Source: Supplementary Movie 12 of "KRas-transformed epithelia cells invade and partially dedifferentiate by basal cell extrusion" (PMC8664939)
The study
The authors use the transparent epidermis of living zebrafish embryos as a model of a simple epithelium. They express the oncogene KRasV12 with EGFP mosaically from the krt4 promoter, which is active in the outer epidermal layer, and film the fate of these cells. EGFP-CAAX is the control.

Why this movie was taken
It belongs to a set of three (Movies 12-14) concerning EGFP-positive cells and the circulation. Green is EGFP, most likely marking KRasV12-expressing cells. The caption gives only the movie number, so the KRasV12 construct, p53 status, body region and magenta marker are not stated. Movie 14 uses gata1:mCherry, which labels blood cells; whether magenta is the same reporter here is unsure. Single panel, 81 frames, 283 by 244 pixels; no clock or scale bar is visible in the frames supplied, and the frame interval and embryo age are not stated for this movie.

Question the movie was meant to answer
Where are the EGFP-positive cells relative to the magenta-labelled structures, and does their position change over time?

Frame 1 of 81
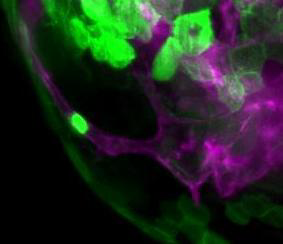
The zebrafish embryo is covered by a thin epidermis, whose outer layer seals the body while the circulation runs in the tissue beneath. The krt4 promoter drives EGFP, most likely with KRasV12, in scattered outer-layer cells. Active KRas keeps growth and motility signalling switched on and can loosen a cell's attachment to its neighbours. In other epithelia, such cells may be pushed out of the sheet or delaminate inward. The movie asks whether EGFP-positive cells reach the circulation and move with respect to it.

The second marker outlines a continuous, branching network of tube-like strands around unlabelled spaces. This suggests vessel walls rather than separate blood cells, although the reporter is not stated. Most strongly EGFP-positive cells are large and clustered, and one is polygonal with a dark centre, probably its nucleus, as expected of epidermal cells. Weaker EGFP along the embryo's margin is probably skin seen edge-on.

One small, compact EGFP-positive cell already stands apart from the clusters. It lies on a narrow strand near the margin, elongated along the strand's axis, as if confined by it. It could be lodged in the lumen, attached to the wall or simply overlying it; a single view cannot decide, nor show how it got there.

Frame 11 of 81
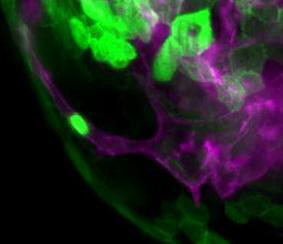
The isolated EGFP-positive cell holds its place on the narrow strand, and the tissue around it is also essentially unchanged. The cell keeps its compact oval shape and its alignment with the strand, with no net movement along it and no visible protrusions, so it is neither drifting nor visibly crawling over this interval. In zebrafish vessels with active flow, a free cell is swept away within seconds. If this strand is a perfused vessel, the cell must therefore be held, either wedged in the lumen or stuck to the wall. A cell outside the vessel, or a vessel without flow, would look just as still.

The strand beside the cell shows two faint parallel edges, and the whole network keeps its branches, which strengthens the reading of fixed vessel walls over moving blood cells. The cell is about as wide as the strand, which fits a snug lodging but does not prove it. The large clustered EGFP-positive cells also stay put, and none is seen leaving its group.

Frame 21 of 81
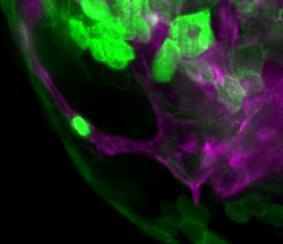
The isolated EGFP-positive cell may be starting to slip along its strand, though very slowly. From about the middle of the interval it edges toward the broader branch point by a little under a tenth of its length, while the vessel bend beside it stays put. It remains compact and aligned with the strand, with no visible protrusion, so a cell pushed gently along a tight tube fits as well as slow crawling. A step this small could also come from slight tissue movement, and the cell is still far from circulating freely.

The densely labelled tissue farther inside moves much faster. Around frame 17 an unlabelled pocket rounds out into a thin-rimmed circle and shrinks again within a frame or two, and at the same moment a row of bright spots of the second marker disappears. The overlying EGFP-positive skin hardly changes, so a depth shift of the whole field explains this poorly. A vessel or cavity changing its filling, or tissue contracting beneath the skin, would be this quick and reversible; the frames do not show which. The large EGFP-positive cells stay in their clusters, suggesting the epidermal sheet is holding together here.

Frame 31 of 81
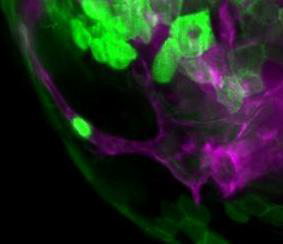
The densely labelled tissue switches abruptly between two appearances while the isolated EGFP-positive cell slips a little farther along its strand. An arch of the second marker forms around an unlabelled oval space in a single frame at frame 22, is largely lost two frames later, and returns in one step at frame 28, after which it stays and brightens. Endothelial cells rearranging to build a lumen would not come and go this fast. A cavity or vessel that fills and empties, pooling blood cells, or underlying tissue moving into view fits better. The skin above barely changes at these steps, so a shift of the whole field is unlikely.

The isolated cell keeps its compact, aligned shape and moves by nearly a tenth of its length toward the branch point. Parts of the epidermis shift by up to half as much, but the vessel bend and branch point beside the cell move much less, so most of this looks like real slip along the strand. Lodging or attachment remains plausible, but entry into the lumen is unproven. No clustered cell detaches.

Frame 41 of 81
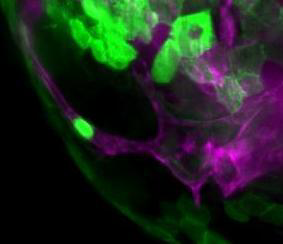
The isolated EGFP-positive cell creeps on along its strand toward the branch point, again by a little under a tenth of its length, while the branch point and the nearest edge of the epidermal cluster stay nearly still. Uniform tissue drift therefore explains this step poorly, though local stretching could contribute. Slow slipping or crawling regains some support. The cell keeps its smooth, compact shape without visible protrusions. Behind it, the strand's two edges run up to the cell, which spans the gap between them; this fits a cell plugging a narrow vessel, although one lying over it would look similar.

The oval space in the densely labelled tissue keeps a rim on all sides. Late in the interval, at about frame 40, the rim on the inner side and the space itself dim together in one step, so the contrast between them survives. A lasting gap inside a vascular loop, with label around it that varies as cells or walls move, now seems plausible. The large EGFP-positive cells remain in place, and none leaves its cluster.

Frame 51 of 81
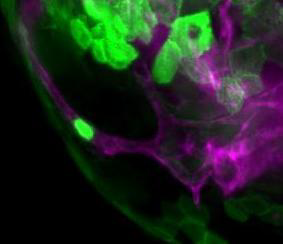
The isolated EGFP-positive cell slows without quite stopping. It moves toward the branch point by about a twentieth of its length, at roughly half its earlier rate, which is only slightly more than the jitter of the surrounding tissue. It stays compact and aligned, without visible protrusions, and still spans the strand, so holding by wall contact or a tight fit remains likelier than active crawling. Whether it lies inside the lumen is still unresolved.

In the densely labelled tissue, the rim around the unlabelled oval space stays fairly complete, which supports a lasting gap within a vascular loop whose rim varies in brightness.

Late in the interval, a bright spot of the second marker beside the weakly EGFP-positive cells becomes a narrow streak, and another strand appears deeper in. The EGFP pattern of the skin above does not change at that moment, so the structures beneath have probably shifted or changed their filling; vessel growth would not appear within a frame or two. No clustered cell detaches.

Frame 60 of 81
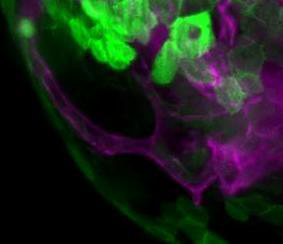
The isolated EGFP-positive cell has probably come loose and travelled inside the vessel. It first keeps creeping toward the branch point by nearly a tenth of its length. Then, between frames 59 and 60, its place is empty and a similar cell lies at the far end of the same strand, about five cell lengths away from the branch point. That sudden step, opposite to the creep, fits a lodged cell carried by fluid better than crawling.

The vessel opens at the same moment: its narrow stretch becomes about one and a half times as wide, and two walls now enclose a darker lumen, including where the cell sat. Pressure may have distended the wall and freed the cell, or the cell's release may have let a collapsed segment refill. This favours the lumen over attachment outside.

The cell now looks rounder and dimmer, perhaps less squeezed or deeper. The densely labelled tissue also changes abruptly, but the epidermal clusters neither move nor change texture at this step. The event therefore belongs to the vessel and the tissue beneath, and a shift of the whole field is unlikely. A second cell cannot be excluded.

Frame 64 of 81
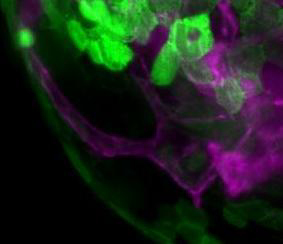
The isolated EGFP-positive cell, if it is inside the vessel, has probably lodged again. In one step at the start of the interval it slips back toward the branch point by a little under half its present length, then stays nearly still. It now sits where a broader, diffusely labelled region tapers into the strand. A loose cell pushed into a tight entrance, or caught by wall contact, would stop like this, whereas steady crawling would not. The cell also brightens and looks better defined, so some of its earlier dimness was probably depth rather than a change in the cell. The vessel behind it stays open but begins to narrow, as if the distending pressure were easing.

At the step when the cell slips back, a dark-centred pocket in the densely labelled tissue fills with the second marker and stays filled, while the skin above is unchanged. A pressure change that moved the cell and pooled labelled cells or shifted vessel walls could link the two.

In the last two steps the tissue itself shifts slightly, skin included, so the embryo has probably moved. The epidermal clusters hold together.

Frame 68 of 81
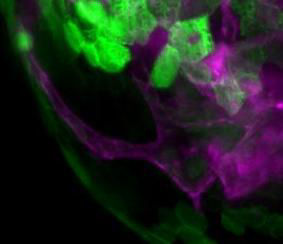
The isolated EGFP-positive cell stays lodged where the broader region tapers into the narrow vessel. Its small displacement matches that of the vessel bend and the epidermal clusters, so the tissue is carrying it and it is not slipping or crawling relative to the wall. The cell dims and its edge softens gradually, which fits a slow change in depth better than loss of EGFP or cell death; it does not fragment. The vessel behind it narrows further but remains wider than when the cell plugged it, so the sudden opening is partly relaxing.

The same tissue movement probably explains the epidermis. The polygonal EGFP-positive cell keeps its outline and nucleus, but its smooth interior becomes a fine mottled pattern, perhaps because the surface nearer the outside, which carries microridges in zebrafish outer skin cells, comes into view.

The filled pocket in the densely labelled tissue loses its compact bright patch, mostly in the last step, leaving a more diffuse, sharper-edged area. Labelled cells could be spreading out or flowing on. No clustered cell detaches.

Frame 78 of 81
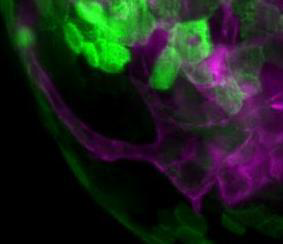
The isolated EGFP-positive cell stays lodged for most of the interval, then, in the last step, shifts by about a third of its length along the vessel, away from the branch point. The nearest epidermal cluster and the vessel bend barely move, so tissue drift does not explain this. The cell also looks rounder and dimmer, with no visible protrusion, which suits a brief push within the vessel more than crawling. It has not entered free circulation.

The vessel behind the cell widens slightly at the same step. Its sudden opening earlier also came with a move away from the branch point, and the cell slipped back before the vessel narrowed. A brief rise in pressure or vessel filling would both distend the wall and push the cell, so this repeat strengthens the idea that fluid moves it.

The filled pocket in the densely labelled tissue regains a dark-centred compartment from about the middle of the interval, and its rims become distinct in the last step. The skin above does not change then, so the tissue beneath is changing; a link with the vessel is possible, but blood flow itself is not seen. No clustered cell detaches.

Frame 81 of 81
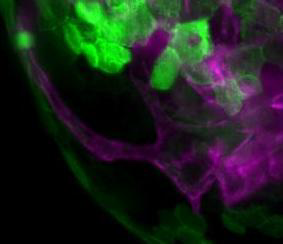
The isolated EGFP-positive cell ends the movie still held at the vessel's narrow entrance. It edges back toward the branch point by about a quarter of its length over two steps, then partly returns, while the nearest epidermal cluster stays nearly still. The vessel narrows again by a similar small amount in the first step back. This looks like a cell rocking in place as pressure or filling changes a little, and not like one that has come free. It stays round but brightens and sharpens, so its recent dimming was probably depth or movement during the exposure, not lost EGFP.

In the densely labelled tissue, the rims seen last time become less distinct, mostly in the first step. The EGFP pattern of the skin above hardly changes, so the tissue beneath has probably moved or refilled, and the timing again matches the cell's.

Overall, one EGFP-positive cell probably lodged, shifted abruptly and lodged again in a vessel, with the vessel opening as it was released. No clustered cell was seen detaching, so its epidermal origin and entry into the vessel remain inferred.

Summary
Zebrafish outer epidermal cells form a sheet sealing the body, while vessels run beneath it. The krt4 promoter drives EGFP, most likely marking KRasV12, in scattered epidermal cells. The second marker outlines a branching network best read as vessel walls. The field matches part of the head in Movie 13, a wider view of the same recording, probably over the brain. No frame interval is given, so times are frame numbers.

One compact EGFP-positive cell is held on a narrow vessel-like strand until frame 59. From about frame 14 it creeps toward the branch point, in all by about two-fifths of its length, while the vessel beside it hardly moves. At frame 60 its place is empty and a similar cell lies about five cell lengths farther from the branch point. The vacated segment widens about one and a half times at the same step, as if a lodged cell had been released. At frame 61 the cell slips back by a little under half its length, then rocks in place to frame 81. The vessel narrows partly by about frame 66 and widens briefly at frame 78, when the cell is again nudged outward. Wall contact or a tight fit probably holds it. The epidermal clusters stay together and do not move at the jump, so a shift of the whole field is unlikely; the embryo itself shifts slightly at about frames 63 to 68.

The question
The movie answers this partly. One EGFP-positive cell lies on the vessel-like network in every frame: near the broad branch point up to frame 59, and at the strand's far end from frame 60. In Movie 13 it already sits near the first place throughout the 99 frames before this movie begins. Its position therefore changes mainly in one jump, if both are the same cell. Alignment, a snug fit, movement along the strand and the vessel opening at release favour the lumen, but a single view cannot exclude a cell outside the wall. Free circulation is not shown. The clustered EGFP-positive cells overlie or adjoin labelled tissue and keep their places. No cell is seen leaving the epidermis or entering a vessel.

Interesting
First, the cell moves outward when the vessel widens (frames 60 and 78). The cell may have plugged a vessel that refilled on release, or pressure may have opened the vessel and freed the cell. The widening is fairly certain; its cause is not. Fluorescent dextran in the blood, with fast volume imaging, would show flow and lumen.

Second, the slow creep runs opposite to the later jump. Weak crawling or adhesion, or a small steady push, followed by displacement by fluid could explain this. The creep exceeds tissue drift, but its cause is open. An actin reporter, with the heartbeat briefly stopped, would separate crawling from pushing.

Third, the isolated cell is much smaller and smoother than the clustered epidermal cells. It could be a shrunken detached cell, a fragment, or a phagocyte carrying EGFP. The size difference is clear; its identity is open. Photoconverting single epidermal cells, combined with nuclear and macrophage reporters, would test its origin.

